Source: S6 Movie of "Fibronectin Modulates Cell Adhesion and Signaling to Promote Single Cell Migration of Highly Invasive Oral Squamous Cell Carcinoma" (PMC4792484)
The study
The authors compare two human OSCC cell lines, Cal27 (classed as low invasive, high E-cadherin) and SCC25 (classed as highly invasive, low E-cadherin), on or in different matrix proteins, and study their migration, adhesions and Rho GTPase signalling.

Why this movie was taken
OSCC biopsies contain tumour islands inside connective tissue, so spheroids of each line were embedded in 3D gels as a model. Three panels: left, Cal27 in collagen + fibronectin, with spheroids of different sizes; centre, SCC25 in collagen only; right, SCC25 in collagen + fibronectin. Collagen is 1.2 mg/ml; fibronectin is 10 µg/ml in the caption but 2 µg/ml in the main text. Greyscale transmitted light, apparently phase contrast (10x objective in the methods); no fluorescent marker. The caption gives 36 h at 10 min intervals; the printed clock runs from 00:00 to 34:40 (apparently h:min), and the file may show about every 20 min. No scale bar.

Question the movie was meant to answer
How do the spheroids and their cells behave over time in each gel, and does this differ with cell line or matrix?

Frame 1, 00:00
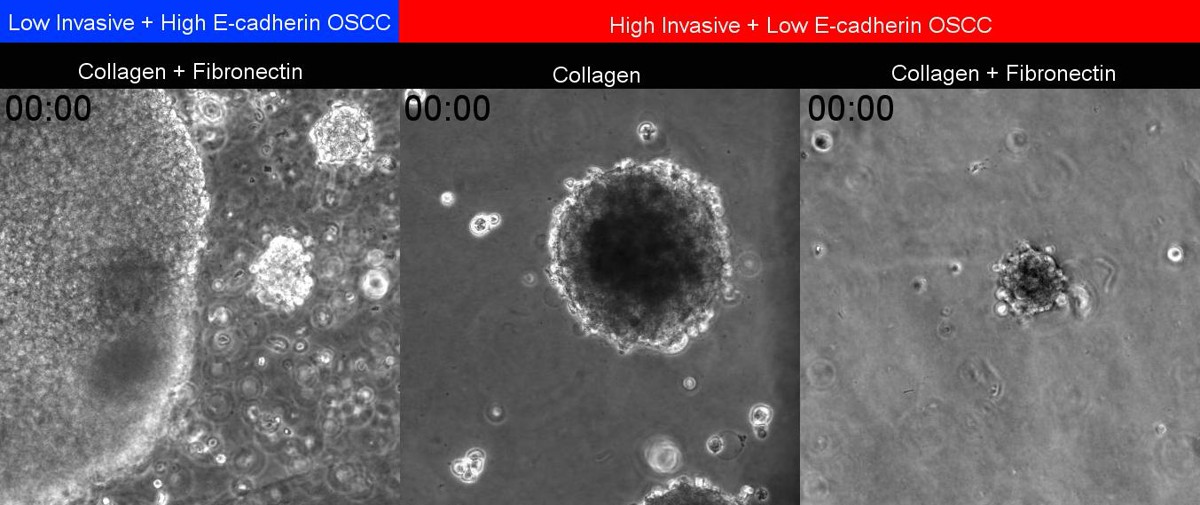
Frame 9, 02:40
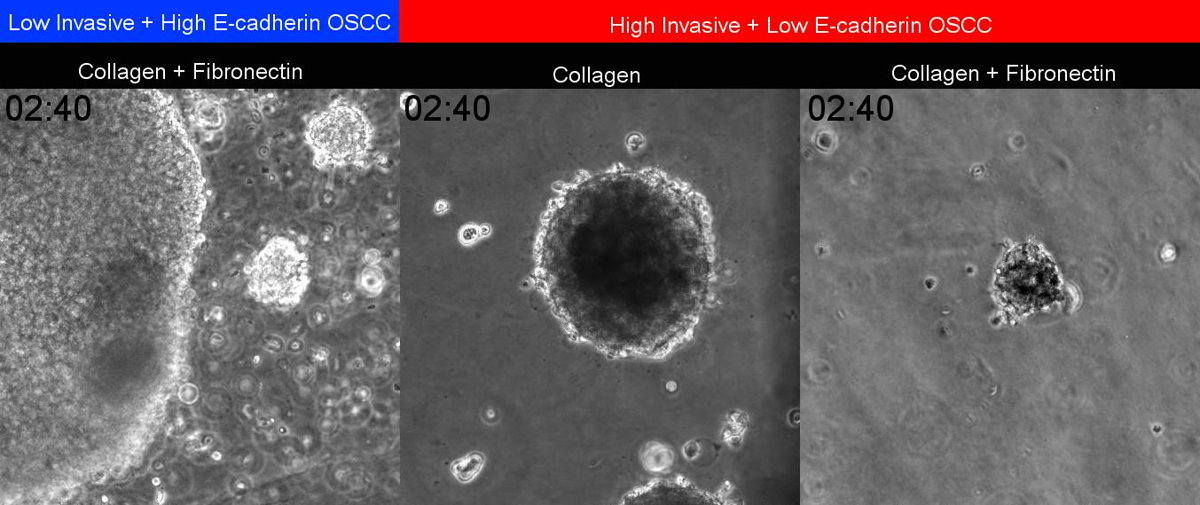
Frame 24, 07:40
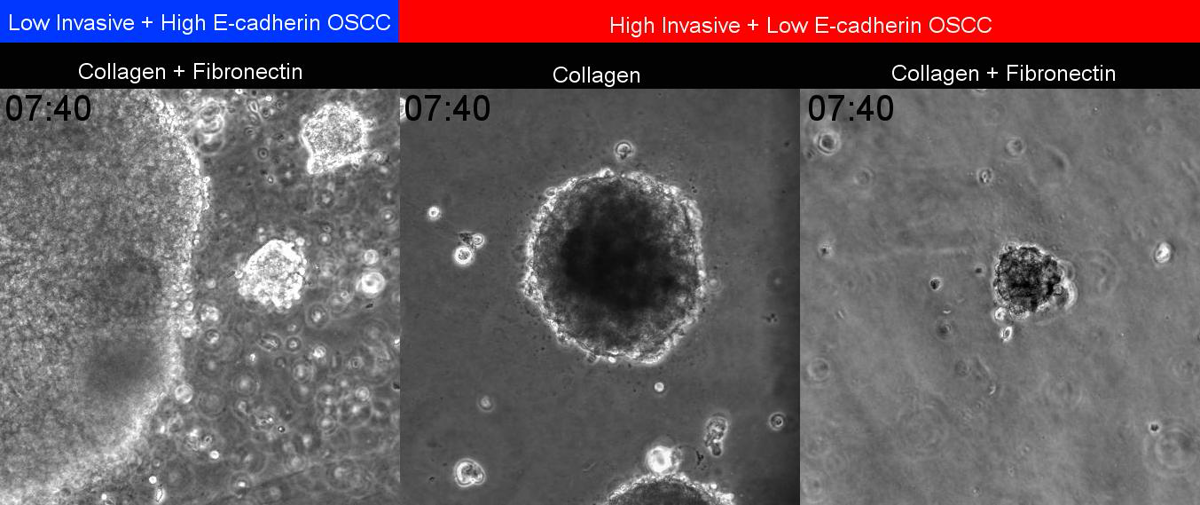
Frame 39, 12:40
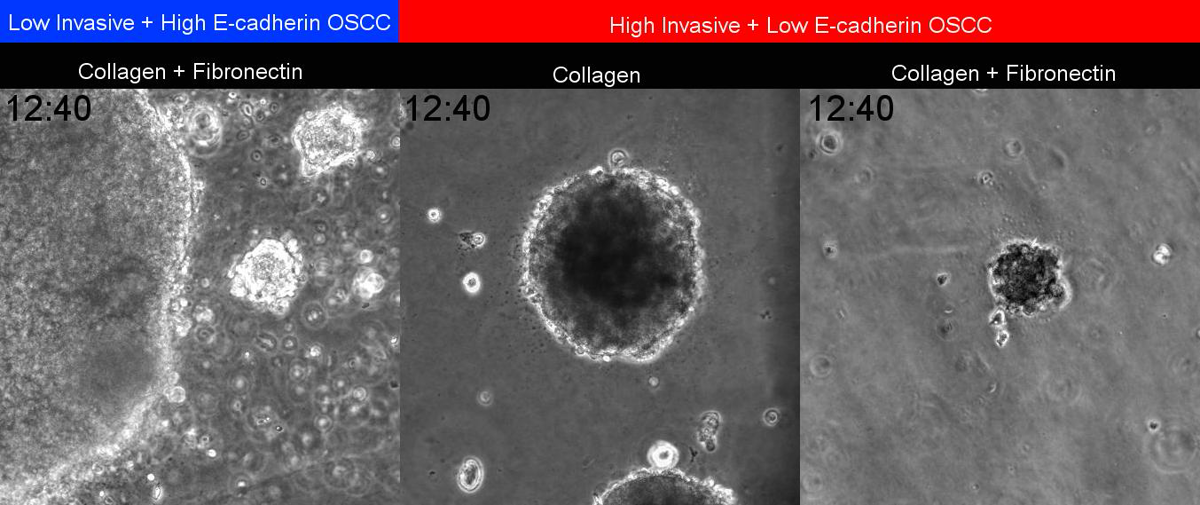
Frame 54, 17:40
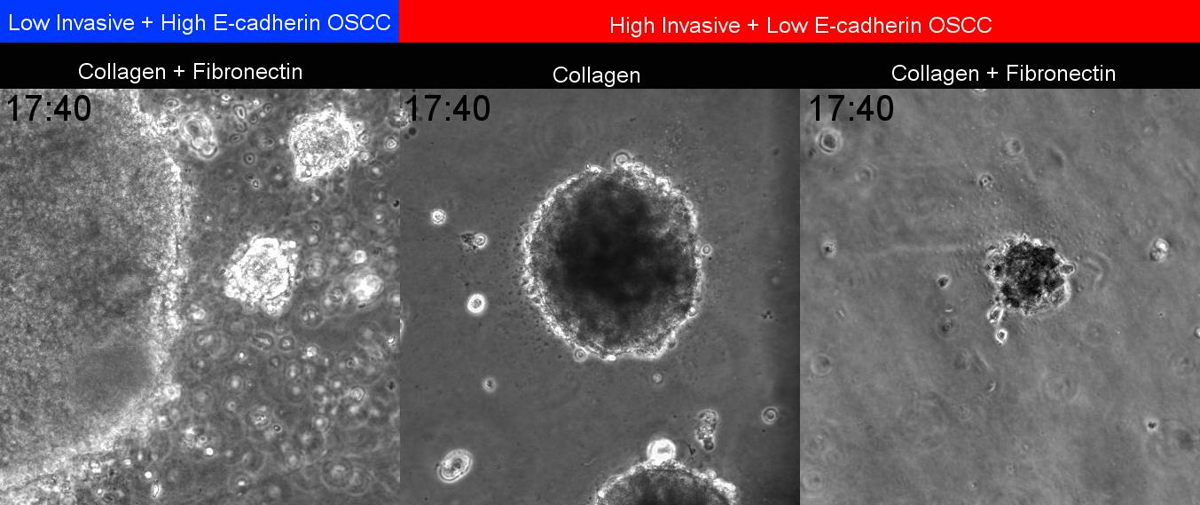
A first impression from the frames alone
Displacement toward the large Cal27 aggregate appears graded, as if it draws the gel in. Seen: over the whole movie the large aggregate's margin retreats, the small clusters shift the same way by less, and a bright cell farthest from the aggregate shifts least. Rigid stage drift would move all of them equally. Earlier notes called the shift largely drift after a shorter interval. Inference: the poorly invasive, high E-cadherin line may contract as a tissue and pull matrix inward, so low invasion would not mean weak matrix traction. This estimate comes from small contact-sheet displacements.

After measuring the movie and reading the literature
Surroundings move inward around one low-invasive tumour aggregate
Around one large clump of poorly invasive mouth-cancer cells, all 28 of the most reliably tracked nearby objects moved towards the clump over about 35 hours, generally more when close than when far, as if the shrinking clump were pulling its gel inward, although the gel fibres and the force behind the motion were not seen.

What cannot be tested comes first: there are no beads, imaged fibres, cell-free gel, myosin inhibitor, z-stack or second large aggregate. This is one aggregate in one field, and the cause is inferred.

The reader's gradient is real. Over 34 h 40 min the visible margin of the Cal27 aggregate retreats about 41 px, both small clusters follow by 27 px and the bright far cell by 18 px. Outside it, 28 of 28 strict features and 49 of 49 patches move inward, and all still do after fitted drift is removed; even if the farthest quarter is treated as drift, 19 of 21 and 31 of 35 nearer ones do. Objects above the aggregate's midline move down and those below move up. Motion is stretched along x and compressed along y, so neither drift nor zoom explains it. The visible interior shrinks in projection (13 trackable of 33 patches). Motion is steady, and the tracker told synthetic drift from synthetic pull.

Several measurements limit the claim. A general affine strain fits patches as well as a decaying pull, so the decay law is not established and an off-frame pull is possible. The aggregate's image loses 38% of its sharpness, so focus or thickness changed. Some cells under the lower margin do not follow. Two of three S4 gels of dispersed Cal27 cells show no such field, but the laminin gel shows one about a fifth as strong; S5 is uninformative.

The best account is an aggregate that compacts while attached to its gel. Surface tension, cell loss or myosin could drive it. The reader's idea that low invasion need not mean weak traction is compatible with this, but traction was not measured. Nor is it shown that the two lines differ or agree: surroundings of the SCC25 spheroids also move inward (17 of 17 features in collagen, 35 of 46 with fibronectin), yet zoom fits the first panel as well and no model wins in the second.

The passages read and Figs 1 and 6 report none of this. Spheroids drawing collagen inward is well known; PMC4896628 is the nearest paper opened, and an unread head and neck SCC study may cover this case. What remains is a new example: one low-invasive oral cancer aggregate. Size-matched Cal27 and SCC25 spheroids in one gel with beads, with and without blebbistatin, would decide it.

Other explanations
1. Rigid stage drift alone: <5%. 28/28 and 49/49 remain inward after fitted drift.
2. Zoom, rotation or isotropic whole-gel shrinkage: <5%. Worse left-out error; strains in x and y have opposite signs. Test caught both synthetic cases.
3. Anisotropic strain of the whole gel, for example pulled by something off-frame to the left other than this aggregate: about 10%. Affine fits equally well; against it, the centre of convergence falls in the aggregate and the interior also compacts.
4. Cells crawling towards the aggregate: about 5%. Multicellular clusters and debris share the motion; dispersed Cal27 cells in S4 barely move.
5. Passive compaction (surface tension, rounding, cell loss, gel fluid redistribution) as main driver within the best explanation: about 40%. PMC11069407 shows surface tension and poroelastic effects can give far-field contraction. Not separable here.
6. Flattening, sinking or focus change: about 10% as main cause. The 38% sharpness loss inside supports some contribution; it would not readily shift clusters 100 px away by 27 px.

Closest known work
Nearest opened: PMC4896628. CT26 spheroids in collagen; image correlation shows radially decreasing collagen flow towards the spheroid from 3 h, peaking near 30 h. Same kind of motion and method; it differs in an invasive colon line, 19 spheroids, imaged collagen and a link to invasion. What is left as new: one Cal27 (low-invasive OSCC) aggregate showing the same motion.
PMC7192581 (opened): forces of glioblastoma and breast spheroids and tumoroids from matrix displacement in collagen.
PMC4791242 (opened): HT1080 spheroids draw beads inward before invasion.
PMC11069407 (opened): glioblastoma spheroids contract far-field collagen before migration, even when swelling; supports the passive rival.
Not opened, title only, through a check: Chen et al. 2019, Acta Biomaterialia, early collagen remodelling around head and neck SCC spheroids correlates strongly with invasion capability. Closest tumour type and may already cover this case.

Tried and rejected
Claim dropped after checking: that SCC25 spheroids do the same (panel models do not support a decaying pull). Claim dropped: that a decaying pull clearly beats other models; on features it leads (5.3-5.4 vs affine 6.0 px median, but rms 6.9-7.6 vs 7.2), on patches it ties. Claim narrowed: S4 is clean in 2 of 3 gels, not 3 of 3. Size-normalised comparison of lines rejected as too scattered. Segmentation of small clusters failed (485 to 4414 px). A first nine-panel run returned nothing and was split. Burned-in clock excluded from fits and counts.

